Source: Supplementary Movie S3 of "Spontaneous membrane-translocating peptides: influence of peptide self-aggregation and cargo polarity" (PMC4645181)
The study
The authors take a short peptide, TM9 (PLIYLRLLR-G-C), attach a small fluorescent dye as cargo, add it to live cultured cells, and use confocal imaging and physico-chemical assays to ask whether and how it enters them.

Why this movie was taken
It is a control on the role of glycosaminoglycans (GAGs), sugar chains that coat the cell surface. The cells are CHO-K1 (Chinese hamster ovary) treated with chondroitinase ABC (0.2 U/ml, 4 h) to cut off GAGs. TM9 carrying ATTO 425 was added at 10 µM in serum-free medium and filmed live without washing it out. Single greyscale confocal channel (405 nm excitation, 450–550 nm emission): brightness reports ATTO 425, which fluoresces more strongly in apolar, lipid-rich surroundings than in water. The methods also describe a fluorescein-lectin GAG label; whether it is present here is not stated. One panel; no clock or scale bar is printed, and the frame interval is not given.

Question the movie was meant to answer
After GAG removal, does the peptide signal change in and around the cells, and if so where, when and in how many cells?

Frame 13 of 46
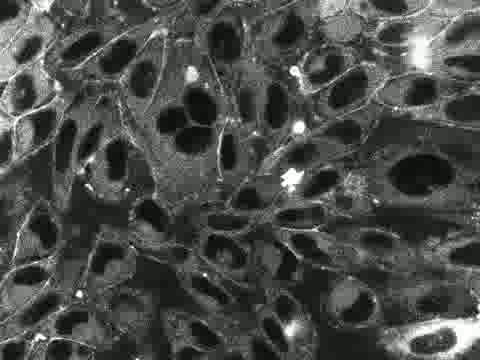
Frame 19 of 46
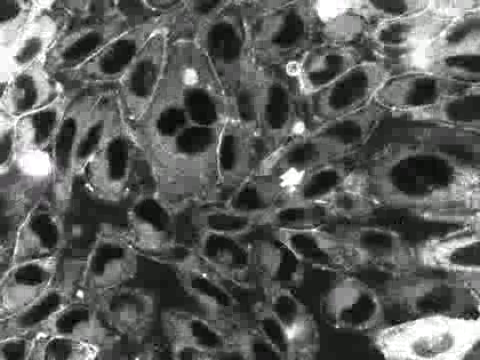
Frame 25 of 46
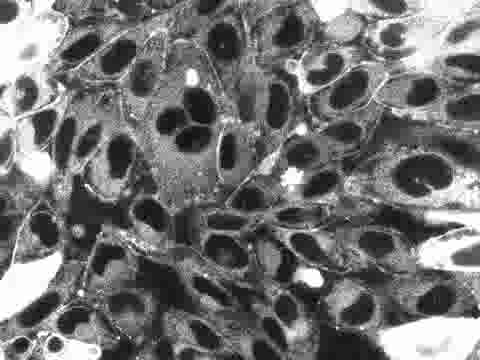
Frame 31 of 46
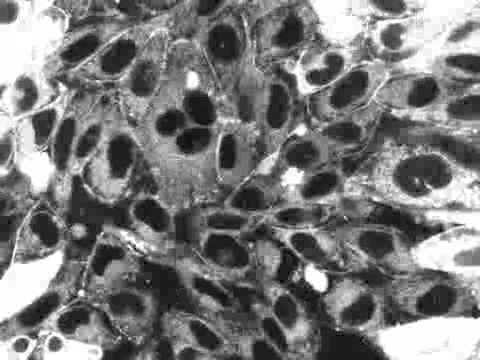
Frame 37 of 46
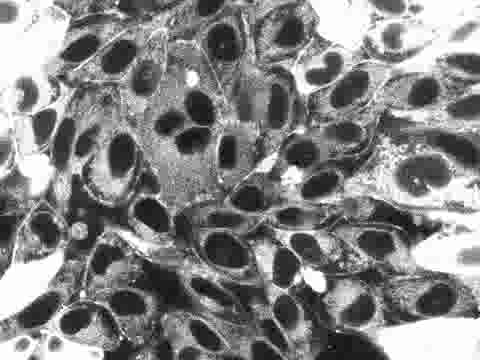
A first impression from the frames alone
Flooding occurs in contiguous edge patches that grow, while the centre is spared. Seen: almost every saturated cell lies at the field border, and each patch grows by adding nearby cells. The upper-left pair becomes a group. The lower-left cells go at about frames 19, 20 and 24-25, and a nearby cell collapses at about frame 40. The centre, including the multinucleate cell, only dims up modestly. Inference: entry may not be a purely independent threshold in each cell. Three explanations are possible: injury spreading from a failed cell to its neighbours, local differences in crowding or peptide supply, or extra 405 nm dose where a scanning beam slows at the field sides. The scan explanation is testable and would change how the movie is read. Few events and one field make chance clustering possible.

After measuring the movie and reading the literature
Brightest cells lie outside the published crop
In one field of sugar-stripped cells, 17 of 60 hand-counted cells became far brighter with peptide than the rest (four of them in a sudden jump), 15 of these within 45 pixels of the border, while the published figure shows the middle of the field, where none of 20 counted cells did so.

The tests that would settle the cause cannot be run: there is one field, no viability dye and no unilluminated area. What follows is what one movie shows.

After the surface sugar chains are cut, the cells brighten with peptide, as the authors say. The first reader noticed that some become far brighter, in groups at the field border. That is real. Of 60 cells placed by hand, 17 flood; 15 are among the 26 within 45 pixels of the border and two among the 34 deeper. Saturated area falls from 37% of pixels at the border to 1% in the centre, although frame 1 is flat. 'Flooding' mixes behaviours: four of 17 jump within two frames, the rest climb more slowly. One of the four appears to fill from a spot at its right end. Nine end with bright nuclei.

Why at the border? A scan-turnaround dose should favour left and right sides. Those sides are favoured, and never-flooded cells show a similar trend, but cells near top and bottom are also over-represented, and neither other movie has a significant border bias. Those movies differ in treatment, so the dose idea is unlikely, not excluded.

Does it spread between cells? Nine of 17 flooders had no earlier flooded neighbour, and nine cells stayed unflooded beside a flooded one for 20 frames or more. Neighbours' times match no better than shuffled ones. A neighbour-risk test is positive at the lowest threshold, mixed at the middle one and null at the strictest. A small influence remains possible.

The favoured reading is that cells differ in readiness. Among border cells alone, the 15 flooders were already brighter in frames 2-6 and rising faster than the 11 others. Against it, the jumpers were not all early-bright: one ranked 33rd of 60. Local supply or crowding would also give early brightness. With about five patches, their touching the border may be chance.

For the paper, the point is narrower. It reports homogeneous spreading in 100% of cells. Figure 3e is a central crop of this field, with 0 of 20 counted cells flooded inside and 17 of 40 outside; Figure 3f follows one central cell. The whole movie shows unequal uptake that the figure leaves out. Whether the flooded cells were dying is unknown. Unequal peptide entry is known (PMC8639150), so this is a new example with an unproven spatial pattern.

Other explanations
1. Spread between touching cells, about 15%. Tests: neighbour timing null (p=0.40). Neighbour-risk test positive at threshold 180 (p=0.004-0.026), mixed at 200 (0.018-0.136), null at 225 (0.22-0.55). Against: nine never-flooded cells had a flooded neighbour for 20 frames or more, including the cell above the bottom-right flooder (143 at frame 46) and the one wedged between lower-left flooders (172). Partial influence is not excluded.
2. Extra 405 nm dose at scan turnaround, about 7%. Needed test (unfilmed area, shifted field) cannot be run. For: left/right association strong (p<1e-4), and the sideways trend in never-flooded cells. Against: flooded counts are 5/7 near both kinds of side, 5/10 left/right only, 5/18 top/bottom only, 2/25 neither; wrap-around x p=0.06, y p=0.002; no significant border bias in S1 or S2.
3. Local crowding, thickness or peptide supply, about 15%. No transmitted-light view of the borders, so untested; would also fit the early brightness.
4. Whole pattern from display, focus or compression, about 3%. These blur levels and times, and one flood time is contaminated, but the bright cells are real.

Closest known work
Nearest: PMC8639150 (opened at passages): direct entry of cationic peptides depends on membrane potential, with low- and high-intensity cells; entry similar with one or 60 laser exposures. Same kind of cell-to-cell difference; other peptides and cells. Left as new: an example in GAG-cleaved cells with TM9, and its place in this field.
PMC4645181 (source, opened): reports cell-by-cell entry from local zones in about 50% of untreated cells, homogeneous entry after GAG cleavage.
PMC3056768 (opened at passages): TMR-TAT plus light damages only irradiated cells; no killing at 430-436 nm, which that dye does not absorb. ATTO 425 does absorb near 405-436 nm, so it neither supports nor excludes the dose rival.
PMC5490399 and PMC10882622, opened at passages: entry into GAG-removed cells; low bulk toxicity of TP2 conjugates; no spatial pattern in passages read.
Searches for neighbour spread or field position found no match.

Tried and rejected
Scan-edge dose: made unlikely, not excluded. Uneven illumination or bleached centre: frame-1 zone means flat. Contact spread as main cause: timing null, exposed cells spared. Front marching inward: flood time rises with left/right distance (rho 0.65, p=0.004), weakly with border distance (0.46, p=0.06); confounded with early brightness, not claimed. 'All flooding is abrupt': only 4 of 17. Early brightness as a by-product of border position: rejected within border cells. Flood time of (3,148): contaminated by a bright object.

